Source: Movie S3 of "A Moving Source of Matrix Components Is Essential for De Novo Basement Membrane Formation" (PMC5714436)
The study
The authors film fluorescently tagged basement membrane proteins and hemocytes (macrophages) in living Drosophila embryos, to ask how basement membrane first forms.

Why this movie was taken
Standard confocal could not resolve dim, small collagen IV (Col IV) signal near hemocytes, so lattice light-sheet was used. No perturbation is stated. After a title card there are four parts. Part 1 (to 01:40 of the video): stage 14 hemocytes, F-actin green, cytoplasm magenta; ventral midline horizontal along the bottom, anterior left; one image per 2 s, played at 25 frames/s. Part 2 (to 02:00): 3D reconstruction, stage 14, Col IV-GFP green, hemocytes magenta. Part 3 (to 02:38): time-lapse of Col IV and hemocytes. Arrows and arrowheads in parts 2 and 3 are the authors' marks. Part 4: hemocyte actin and Col IV-GFP, every 3 s; the last frame shows grey Hemocyte and Col IV panels, and at right a heatmap of Col IV movement tracked over 6 s (PIV; red high, blue low, arbitrary units) over the Col IV image. Clocks in parts 3 and 4 are min:s; scale not given.

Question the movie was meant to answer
How do hemocytes move, where is Col IV relative to them over time, and does the Col IV matrix itself move?

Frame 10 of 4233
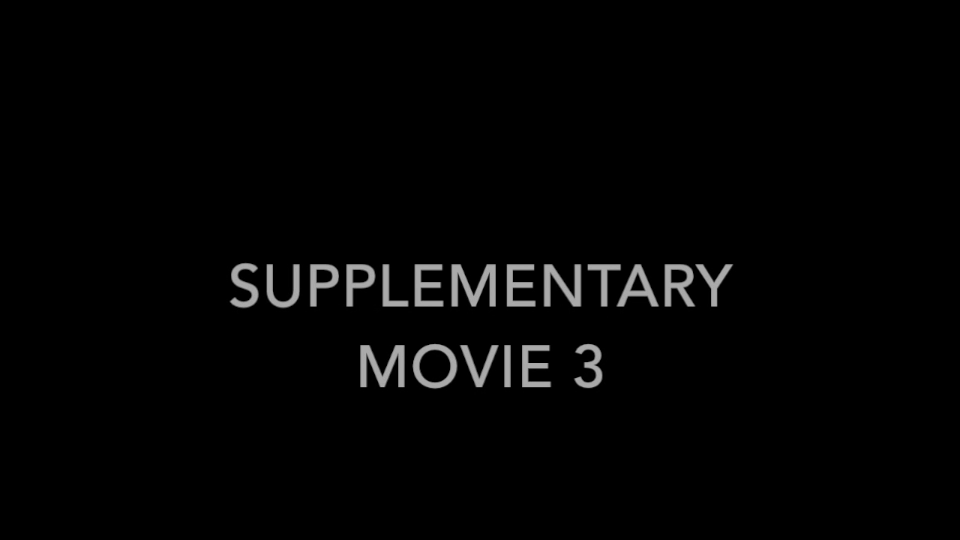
The system is the Drosophila embryo's hemocytes, migrating macrophages, and the basement membrane forming around them. From other work, these cells arise in the head mesoderm and spread along the ventral midline. Around stage 14 they move out laterally in the thin fluid-filled space between the epidermis and nerve cord, and contact repulsion helps space them evenly. Branched actin pushes out their broad lamellipodia, while actomyosin contraction and retrograde flow coupled to adhesions provide traction. Hemocytes are also a major embryonic source of collagen IV, a trimeric protein that is secreted and assembles into a network with laminin, nidogen and perlecan on tissue surfaces.

That dual role leaves open how soluble collagen becomes a continuous sheet. Migrating cells might lay it down as trails, or it might spread through the hemolymph and assemble at distant surfaces. Cells crawling over the new matrix might also pull on it. F-actin and cytoplasmic labels will report protrusion and cell body movement. Col IV-GFP can mark both protein still inside hemocytes and matrix outside them, so its position relative to the cell edge will matter.

This frame is only the title card; no cell or matrix is visible, so the state of the system cannot yet be judged.

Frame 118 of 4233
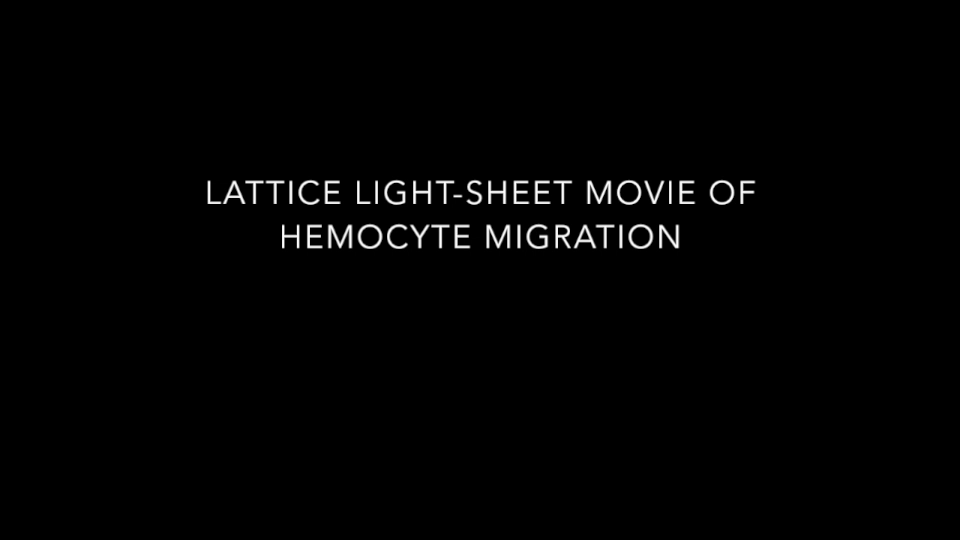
No hemocyte or matrix is visible yet, so this interval says nothing new about the embryo; the caption only introduces hemocyte migration as the first subject.

The coming part can test how these cells move, but not where collagen goes, because it labels F-actin and cytoplasm and not Col IV. One image every 2 s should be fast enough to follow lamellipodia as they extend and fold back. In other studies of these cells, actin flows rearward within the lamella at micrometres per minute, several times slower than would blur at this rate, while the cell body advances at a similar or lower speed. If the cytoplasm follows a persistent actin-rich front, the hemocyte is truly translocating; if the front extends and withdraws around a stationary body, it is probably only probing its surroundings.

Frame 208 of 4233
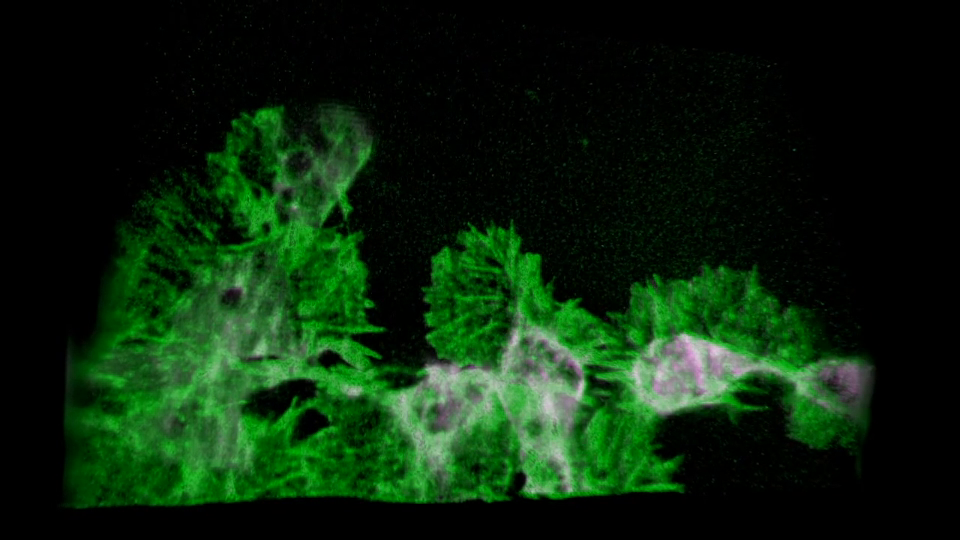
The hemocytes are spread and polarised near the ventral midline, with several broad actin-rich lamellae facing the cell-free lateral space and one cell already further out anteriorly. That arrangement fits the start of lateral dispersal, but a single time point cannot show which fronts are advancing. Each fan contains radial F-actin bundles that end as short spikes at its edge. In other studies of hemocytes, such bundles, built with Fascin and Ena, lie within a branched Arp2/3 network and stiffen the lamella.

The cytoplasm is concentrated in thick, rounded bodies behind these thin sheets, as expected if actin extends the front and the body is drawn after it. Neighbours still touch or overlap, so contact repulsion has probably not yet spaced them. Small round voids in several bodies exclude both labels; they are probably vacuoles, perhaps phagosomes holding apoptotic corpses, which these macrophages clear as they migrate.

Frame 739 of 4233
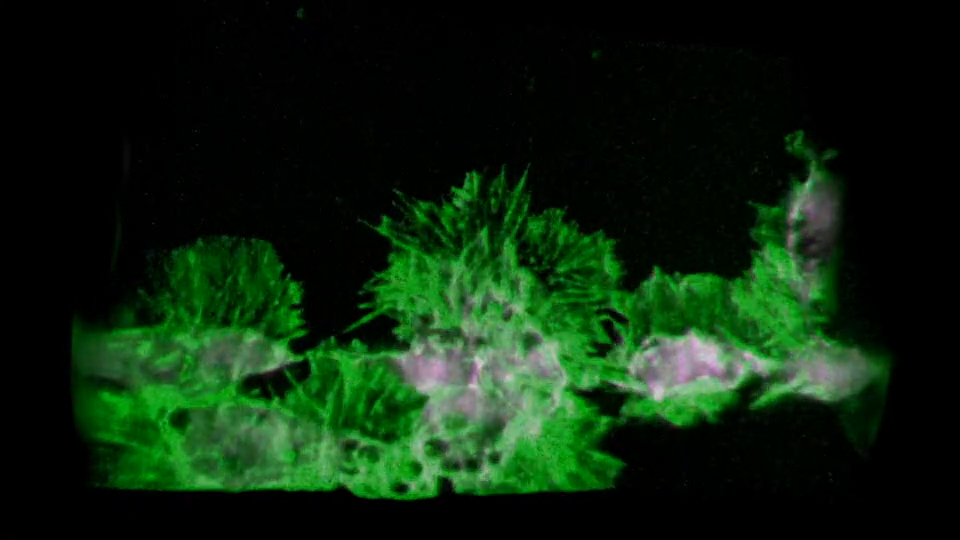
The hemocytes remodel their actin fronts much more than they move their bodies. The first half of the interval only turns one stored time point in 3D, so its apparent stillness is not biological. Once time runs, the outlying anterior cell appears compact and spiky, clear of its neighbours, and then leaves the view. The broad anterior lamella collapses to spikes, and a neat new fan later forms from a body lying along the midline. The central fan also narrows and then widens. This suggests that branched actin fills in repeatedly between or around stiff bundles, while retraction may reflect contractility or contact repulsion.

The posterior body holds its place behind a persistent fan, so protrusion alone does not mean translocation. This weakens my earlier reading of fans as the start of dispersal. Another hemocyte enters at the posterior edge and meets its neighbours without visibly repelling them yet. The central bodies now hold many vacuoles, consistent with active engulfment, though no uptake is visible.

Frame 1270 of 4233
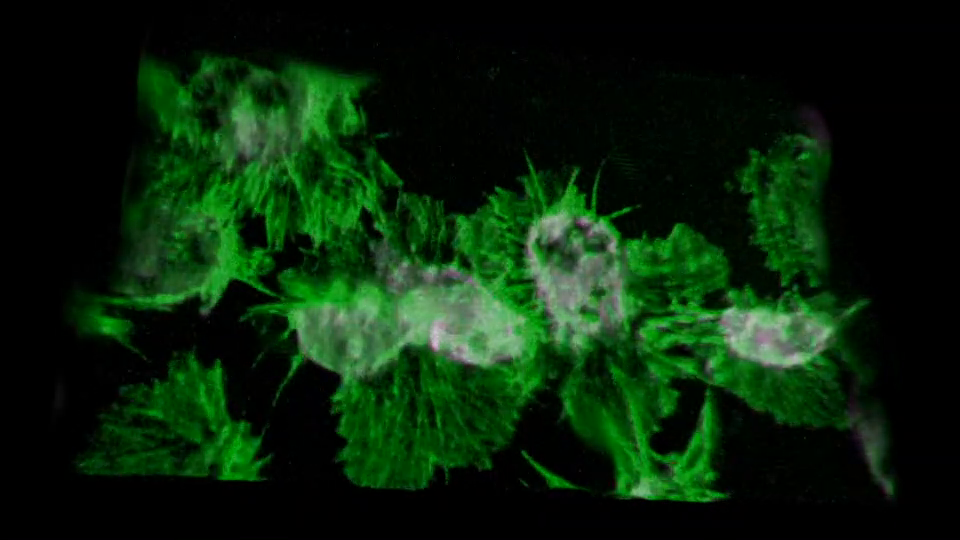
A vacuole-filled hemocyte now truly translocates, then reverses. Its body leaves the midline cluster and moves laterally behind a broad actin fan, which narrows before a new fan forms on the midline-facing side and the body follows it back. By the end, thin actin spikes remain on its lateral side, probably retraction fibres or residual bundles. So fans can precede body movement, which partly restores my earlier dispersal reading, but direction does not persist. Contact repulsion alone does not readily explain the return toward neighbours; a local cue or corpse may contribute. Its large vacuoles travel with it, supporting stored phagosomes.

Anterior cells also spread laterally, and gaps open between groups. The central midline bodies move little, lying elongated while fans form first laterally and later across the midline, then becoming rounder. They are probably confined or anchored there, with actin polymerising outward without enough net traction to carry the body along.

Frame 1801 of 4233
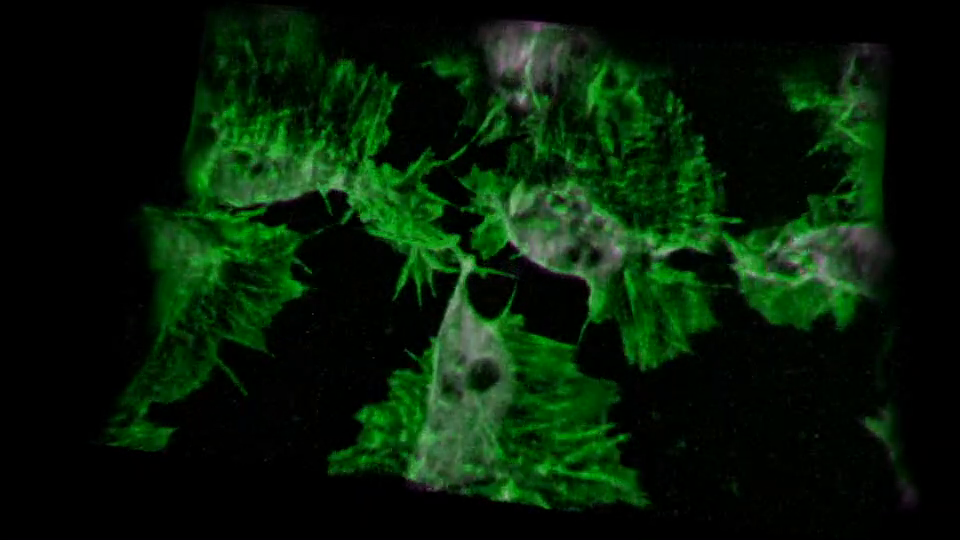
The hemocytes now disperse: the crowded row breaks up and cells leave it in opposite directions. One vacuole-filled cell rounds up within spikes and moves out laterally. A posterior neighbour departs the other way, and later a central body follows in that direction. This last cell spreads a broad fan around its front and sides while its tapered rear stays tethered to neighbours, so I was wrong to think these central bodies were anchored.

Before separating, neighbours are joined by straight actin-rich bands. One vacuolated cell is drawn into a long cytoplasm-containing process that thins and then disappears, leaving only fine strands. This fits contact repulsion; in other studies, touching hemocytes couple their actin networks, build tension, then recoil. Tension is not measured here, and slow retraction of old adhesions could look similar.

Since the stated midline runs along the lower border, the row I called midline probably lies lateral to it, and the last cell is heading medially.

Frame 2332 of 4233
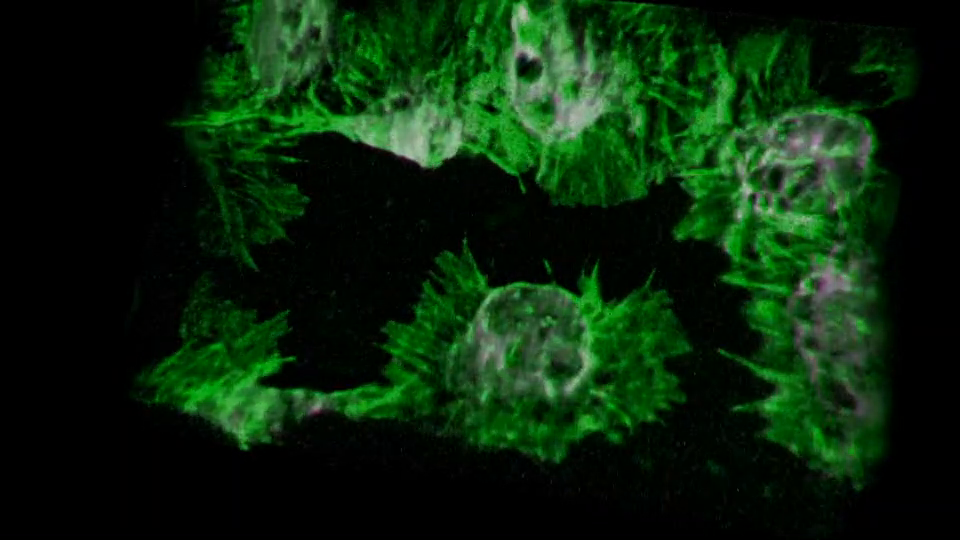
A second hemocyte now repeats the medial exit, so these cells seem to move into free space and not along one fixed direction. The first cell reaches the midline, its tether thinning to a strand that still bears a spiky actin tuft, then stretches along the midline and moves anteriorly. A large vacuolated neighbour then spreads a fan into the vacated area and its body follows. Its broad lamella already wraps the front and both flanks while a thick link still joins its rear to a lateral cell. That link thins and parts over about 1.5 min (at 2 s per image), and actin strands from another lateral cell let go about a minute later. The body becomes round before these last strands release, and the rear margin stays narrow and spiky, so losing rear tension is not clearly what reshapes it. An actin ring briefly surrounds one of its vacuoles, perhaps a young phagosome.

Its anterior fan now meets a process from the first cell without visible recoil. Contact repulsion may help partition the space, but the lateral cells crowd together again, so I overstated their dispersal: separation and renewed contact alternate. Where collagen lies in the space they cross remains unknown.

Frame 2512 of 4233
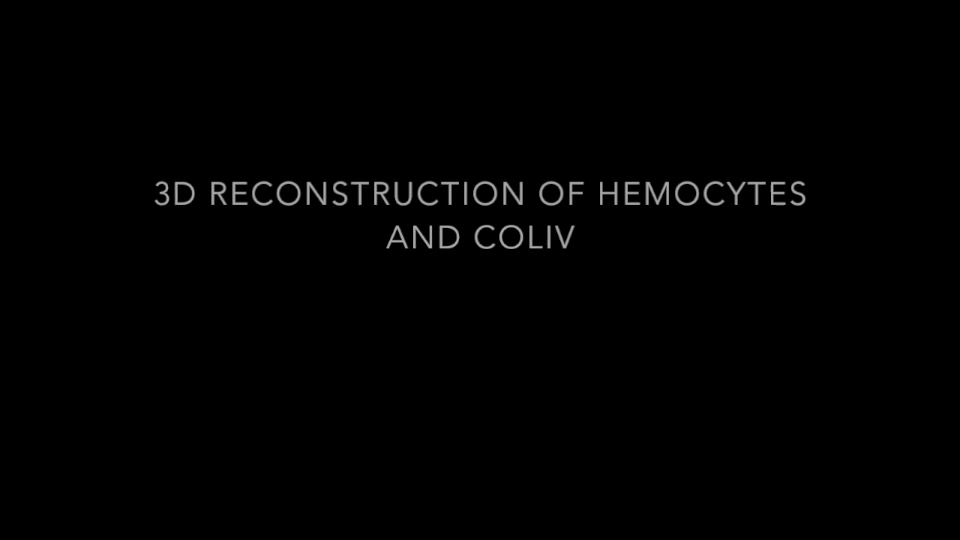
Two hemocytes now go through a full sequence that looks like contact repulsion. The round medial cell and the vacuolated lateral cell push fans together until their lamellae overlap. Straight actin bundles then line up across the overlap between the two bodies, and within about 2 min of overlapping (at 2 s per image) the sheets part. Separation leaves long spikes on the medial cell's lateral side and one thin strand, probably retraction fibres, while its lamella becomes biased anteriorly, away from the contact. This supports my earlier account of coupled actin networks, tension and release, though tension is still only inferred.

The response is selective or transient. The lateral cell loses a cytoplasm-containing rear process, shifts posteriorly and ends with its body against a neighbour, and the medial cell stays in touch with the anterior one. Its new fan also spreads laterally again.

The current frame is a caption, so collagen's position remains unknown.

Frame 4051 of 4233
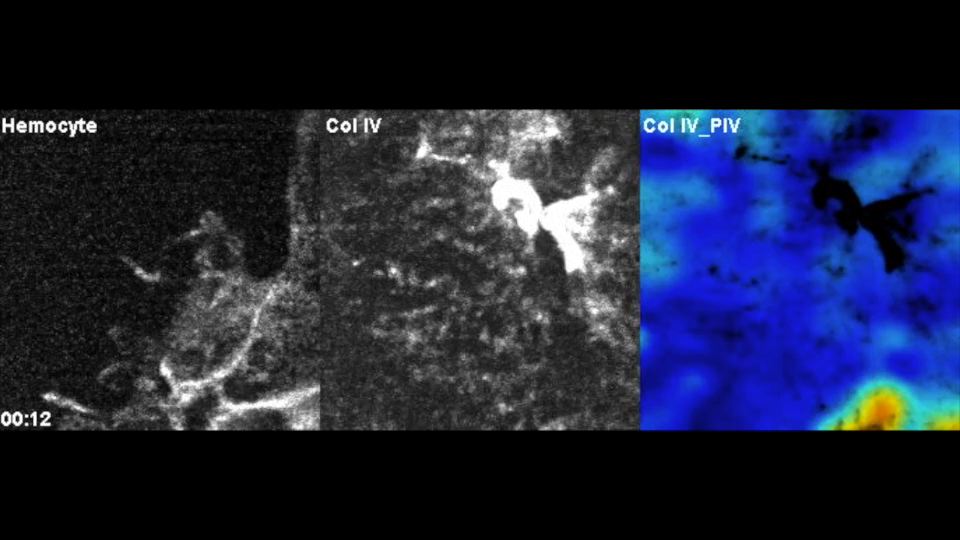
Hemocytes appear to add collagen IV locally, where their processes reach. In the 3D view, the bodies along the ventral midline are packed with Col IV puncta, probably secretory compartments. Fine Col IV lies around and beneath them, and Col IV columns, labelled by the authors as nerve cord channels, project inward from the row.

Over the next 16 min, the cells repeatedly extend and withdraw lamellae and spikes across a lateral zone that starts almost free of Col IV. Small deposits, marked by the authors as newly deposited, appear beside process tips, and one stays in place, clear of the cell, when its process retracts. In cell-free parts of the 6 µm beyond the original edge, Col IV rises at least threefold, but only about 1.1-fold in matrix already formed on the other side. By 16:00 it includes long, probably mediolateral fibrils. This favours local deposition over even spread through hemolymph, although soluble Col IV captured on surfaces the cells have crossed could look similar.

In the last part (00:12), fine Col IV already extends beyond detectable hemocyte actin. A thick, branched accumulation abuts the cell's edge and is probably extracellular, perhaps the mouth of a channel. Most PIV values over 6 s are low. One peak overlaps converging actin-rich bands at the image border, so traction, moving intracellular Col IV or tracking error could explain it.

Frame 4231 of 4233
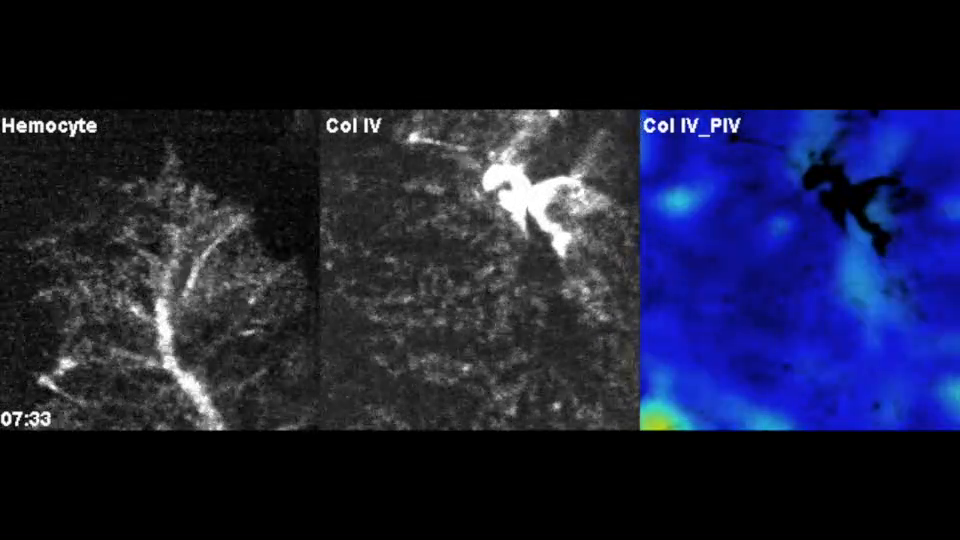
The hemocyte advances across Col IV that was already in place; the matrix deforms briefly near the cell but otherwise moves as one sheet. Between 00:12 and 07:33 its irregular, spiky front fills out into a broad lamella, while one actin bundle swings inward and thickens into a long axial spine with finer bundles fanning from it. The spine probably stiffens the front as branched actin fills between the bundles.

Up to 01:27, the thick accumulation and the fine Col IV beside the cell shift together by about 3–4% of the field width, while fine Col IV farther away hardly moves. Most of this springs back by 02:24, as a process beside it withdraws. This suggests an elastic matrix briefly strained by the cell, but the shift is away from the main bundle, so it is not simple pulling toward it. Early PIV peaks fit this episode; values are later mostly low even beneath the strong spine, apart from scattered patches and a broader rise near 06:54.

Over the 7 min, all the Col IV, under and beyond the cell, also drifts together by about 5% of the field height, probably tissue movement. In other work Col IV flows coherently over the condensing nerve cord (PMC10390342). The accumulation keeps its branched form as the lamella reaches it, which supports an extracellular location. Fine Col IV does not brighten where the lamella passes, although 7 min may be too short to detect slow deposition.

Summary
Hemocytes move by cycling actin-rich lamellae, contacts and releases repeatedly reset their direction, and their processes appear to leave collagen IV in the ground they cover. In part 1 (about 65–70 min of real time after the 3D turn, if each video frame is one image), fans first extend and collapse around bodies that move little (to 0:30 of the video). One vacuolated cell then moves out and reverses (0:30–0:51). The row next breaks up (0:51–1:12): cells leave in opposite directions and neighbours part across straight actin bands. A second cell takes the medial route as its rear links thin and part (1:12–1:33). Two cells then overlap lamellae, align actin bundles and separate (1:33–1:40), as in contact repulsion, though contacts also re-form. Part 2 shows cell bodies full of Col IV puncta beside fine extracellular Col IV and nerve cord channels. In part 3 (16 min), Col IV fills a nearly empty lateral zone repeatedly covered by hemocyte processes. In part 4 (00:12–07:33), a lamella spreads over Col IV already present, which deforms briefly beside the cell. Branched actin, adhesion and actomyosin tension are inferred from other work.

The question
Largely answered. Hemocyte movement is clear (frames 739–2512): actin fronts can lead the body, but many never carry it, and direction changes with contact and release. Col IV lies inside the cell bodies and outside them as fine puncta and fibrils (2512–4051). New deposits appear beside process tips, one remains after withdrawal, and Col IV rises at least threefold in cell-free parts of the zone visited. This favours local deposition; capture of soluble Col IV is not excluded. In this paper's Movie S4, embryos overexpressing Pvf2 keep hemocytes clumped at the head and show strong Col IV structures mainly there, which agrees, although Pvf2 could act in other ways. The matrix does move (4051–4231): Col IV beside the cell shifts by about 3–4% of the field and mostly recoils within about 2 min, and the whole matrix drifts slowly together, probably with the tissue. Most 6 s PIV values are low. The forces are not measured, and the map is blacked out over the thick accumulation.

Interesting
1. Col IV is added at the matrix margin where processes have been, and later includes long fibrils (frames 2512–4051). Processes could secrete it there, or lay down something that captures it from hemolymph. I am confident of the local rise, less so of the route. Photobleaching a strip beside one hemocyte, and comparing recovery where processes do and do not reach, would help; so would blocking Col IV secretion in that cell alone.

2. Col IV beside the cell shifts and recoils within about 2 min, but away from the main actin bundle (frames 4051–4231). It could be an elastic network pushed or pulled by a nearby process, or local tissue movement. The shift is measured in one cell, and its cause is a guess. Imaging the underlying tissue alongside Col IV, and cutting the process by laser with control cuts beside it, would separate these.

3. Vacuole-filled hemocytes still migrate, one reverses toward its neighbours (frames 739–1270), and actin rings briefly surround vacuoles in another (frames 1801–2512). Corpse load or an attractive corpse could bias direction. The vacuoles are clear, but I am unsure that they are phagosomes. An apoptosis reporter, an acidification marker, and embryos lacking apoptosis or the engulfment receptor Draper would test this.

